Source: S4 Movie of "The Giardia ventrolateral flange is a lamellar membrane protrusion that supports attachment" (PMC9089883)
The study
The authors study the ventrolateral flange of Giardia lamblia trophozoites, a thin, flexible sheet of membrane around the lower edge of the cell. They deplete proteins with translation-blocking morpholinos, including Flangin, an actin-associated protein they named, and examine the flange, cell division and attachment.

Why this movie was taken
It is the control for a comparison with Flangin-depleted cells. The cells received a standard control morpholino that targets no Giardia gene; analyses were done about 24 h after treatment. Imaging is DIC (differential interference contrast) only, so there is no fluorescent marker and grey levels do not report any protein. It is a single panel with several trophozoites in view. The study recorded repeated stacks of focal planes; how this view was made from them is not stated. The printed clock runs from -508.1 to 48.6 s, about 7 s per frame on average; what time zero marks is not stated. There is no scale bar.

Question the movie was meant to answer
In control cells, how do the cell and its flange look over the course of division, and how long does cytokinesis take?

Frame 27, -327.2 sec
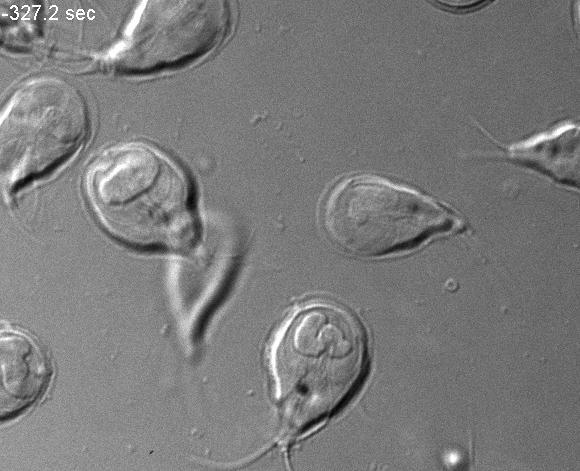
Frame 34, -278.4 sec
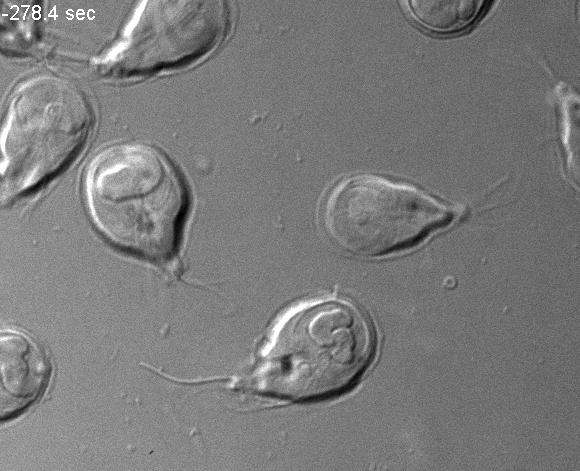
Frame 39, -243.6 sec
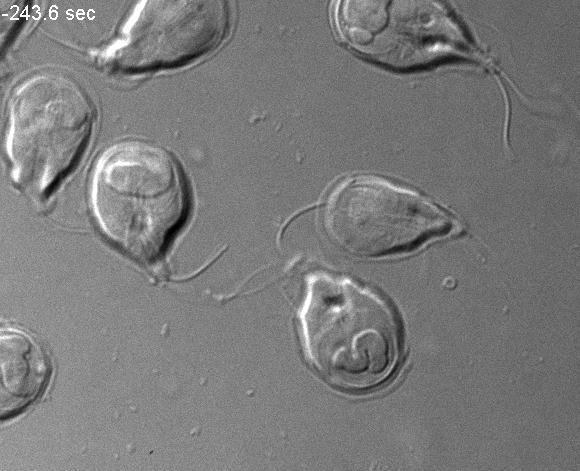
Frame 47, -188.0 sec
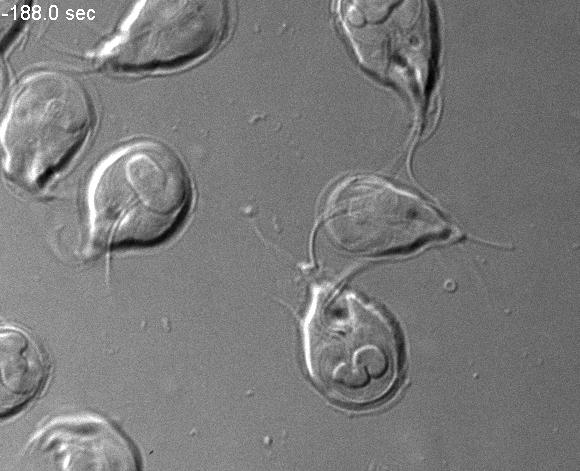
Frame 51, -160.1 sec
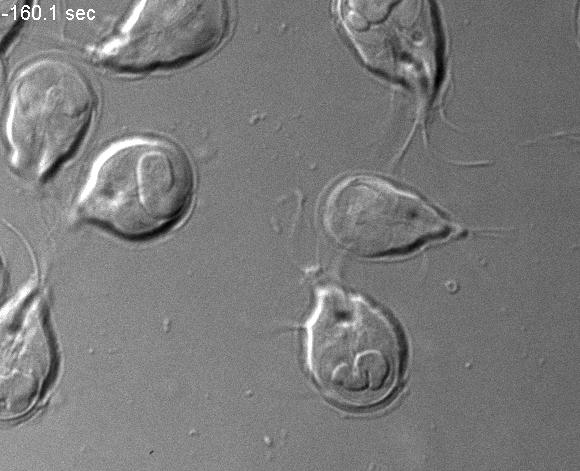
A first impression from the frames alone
Separate pivots of the two-lobed cell add up to about one full turn, nearly all in one rotational direction, and two other cells show net turning the same way. Seen: the two-lobed cell's tail points successively down, left, up, right and down-right (clockwise as displayed) between about -327 and -63 s. The cell stays near one place and largely holds that orientation afterwards. The lower-left cell's tail goes up, right, down from about -160 to -111 s, and again up, right, down-right from -21 to 48.6 s. The top cell goes right, down, left, up, with partial reversals. The divider turns both ways, so the bias is not universal. The notes treat these as unrelated pivots. Known: the disc is a chiral spiral. Inference: swivelling of attached cells may be biased, for instance by disc chirality or asymmetric flagellar beating, making it a ratchet-like rotation and not random tail flexing.

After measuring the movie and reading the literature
Attached Giardia cells turn persistently one way
A few Giardia cells on glass slide and turn through half a circle or more, each mostly keeping its own direction, but four turned clockwise and two counterclockwise, so no shared handedness is shown.

What cannot be tested comes first: no movie opened perturbs the flagella or disc, and the viewing side is not stated in the passages read, so cause and true handedness are open. The count is 4 clockwise and 2 counterclockwise among 6 cells in three movies that turned 180 degrees or more.

The first reader saw a cell with a two-lobed inclusion turn almost a full circle one way. This is real. Rotating-template tracking of every frame gives +302 degrees clockwise as displayed between frames 27 and 65, with 25 degrees of backtracking and no step over 26 degrees (frames). Over the whole movie backtracking is 86 degrees. Disc, nose and tail turn together, so it is not tail flexing. By eye, the lower-left cell turns about 460 degrees if its off-field passage is counted, and the top cell about 250 degrees with a later reversal.

The cell does not pivot on a fixed disc. The disc centre traces a loop about 55 pixels wide, over a third of the cell's length: it slides as it turns, in bursts. This fits published skimming, the loosely sealed stage of attachment; rotation has been ascribed to the anterior flagella (PMC3150270). That link is inference.

The other movies separate two claims. Persistence within a cell is strengthened in one further cell: in S5 a Flangin-depleted cell approaching division turns 1,180 degrees clockwise in about 196 seconds, though it backtracks about 25 degrees before and after. Shared handedness is not supported: another cell in that field turns 215 degrees counterclockwise, and an S7 cell about 213 degrees counterclockwise across a tracking gap. S7 may be a flipped view, but even five against one would not be significant. Other cells barely turn: net +47, -10 and +3 degrees in S5, and an S2 daughter holds its heading in sampled frames. The divider in the main movie swings both ways.

Flow is unlikely, because neighbours turn independently, but it was not measured. Tracking error is unlikely; one ambiguous S5 step is excluded.

The source paper's text and Fig 4 use S4 and S5 for cytokinesis timing and flange width and do not mention turning. Searches reached open-access work only, so absence of a signed rotation record is weak evidence.

Verdict: a sound observation of probable ordinary skimming with notable persistence in a few cells; the directional bias is unproven. Signed tracking of many cells, with viewing side recorded, would decide it.

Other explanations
1. Intrinsic chiral bias (spiral disc or asymmetric flagella), about 13%.
For: 4 of 6 large rotators, including all 3 in this movie, are clockwise.
Against: 2 of 6 turn over 200 deg the other way, one in the same S5 field as a clockwise cell. Two-sided binomial for 4 v 2 is p about 0.69. The S7 view may be flipped (its DIC shading differs); that would make it 5 v 1, p about 0.22, still not significant.

2. Fluid flow or contact with neighbours, about 10%.
For: the two-lobed cell stalls while its tail touches the central cell, and swimmers pass by.
Against: neighbouring cells do not turn together, and the S5 divider makes several turns largely in open space. Local flow was not measured.

3. Tracking, aliasing or drift artefact, under 2%.
Against: main-movie steps are at most 26 deg, and stuck debris stays in place in the crops, although one ring-shaped particle shifts at about frames 57-58 near the beating tails. In S5 the steps reach about 83 deg but pass through consistent intermediate angles; the frame 83 to 84 step (+115 or -245 deg) is ambiguous and is excluded from the 1180 deg.

4. Tail flexing only: excluded, because the nose and bare-area lobes turn with the tail.

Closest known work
Nearest: PMC3150270 (House 2011; passages opened). Same: trophozoites skim on the surface with disc edge and flange in contact, pause and reattach; rotational movement is ascribed to anterior flagella (citing earlier work) and forward movement to ventral flagella. Differs: no signed rotation, full turns or handedness in the passages read. Left as new: only a signed, frame-by-frame record of multi-turn persistence in a few cells.
PMC8986099 (DAAP1, 2022; passages opened). Same: early-stage cells skim or remain stationary, late-stage cells stay in place. Differs: no rotation measurement.
PMC3439489 (ventral disc structure; abstract opening seen, not opened): the disc is a spiral microtubule array.
PMC5308837 (trypanosome swimming; abstract opening seen, not opened): chiral shape and rotation while swimming, in other organisms and not attached.

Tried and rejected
Threshold segmentation with mask-shape orientation failed because flagella and touching cells merged. It was replaced by rotating-template tracking, which agrees with the frames by eye. Tracks that jumped between cells were discarded on low scores: S5 A, B and F after about frame 55, S5 C frames 57-85, and the first S7 track after about frame 52, restarted at 57. S5 F seems by eye to swing from right-down to upper-left, clockwise, but its track failed (net +16 deg), so it is not counted. Whole-frame phase correlation was unreliable for drift because moving cells dominate it. S9 was not used.

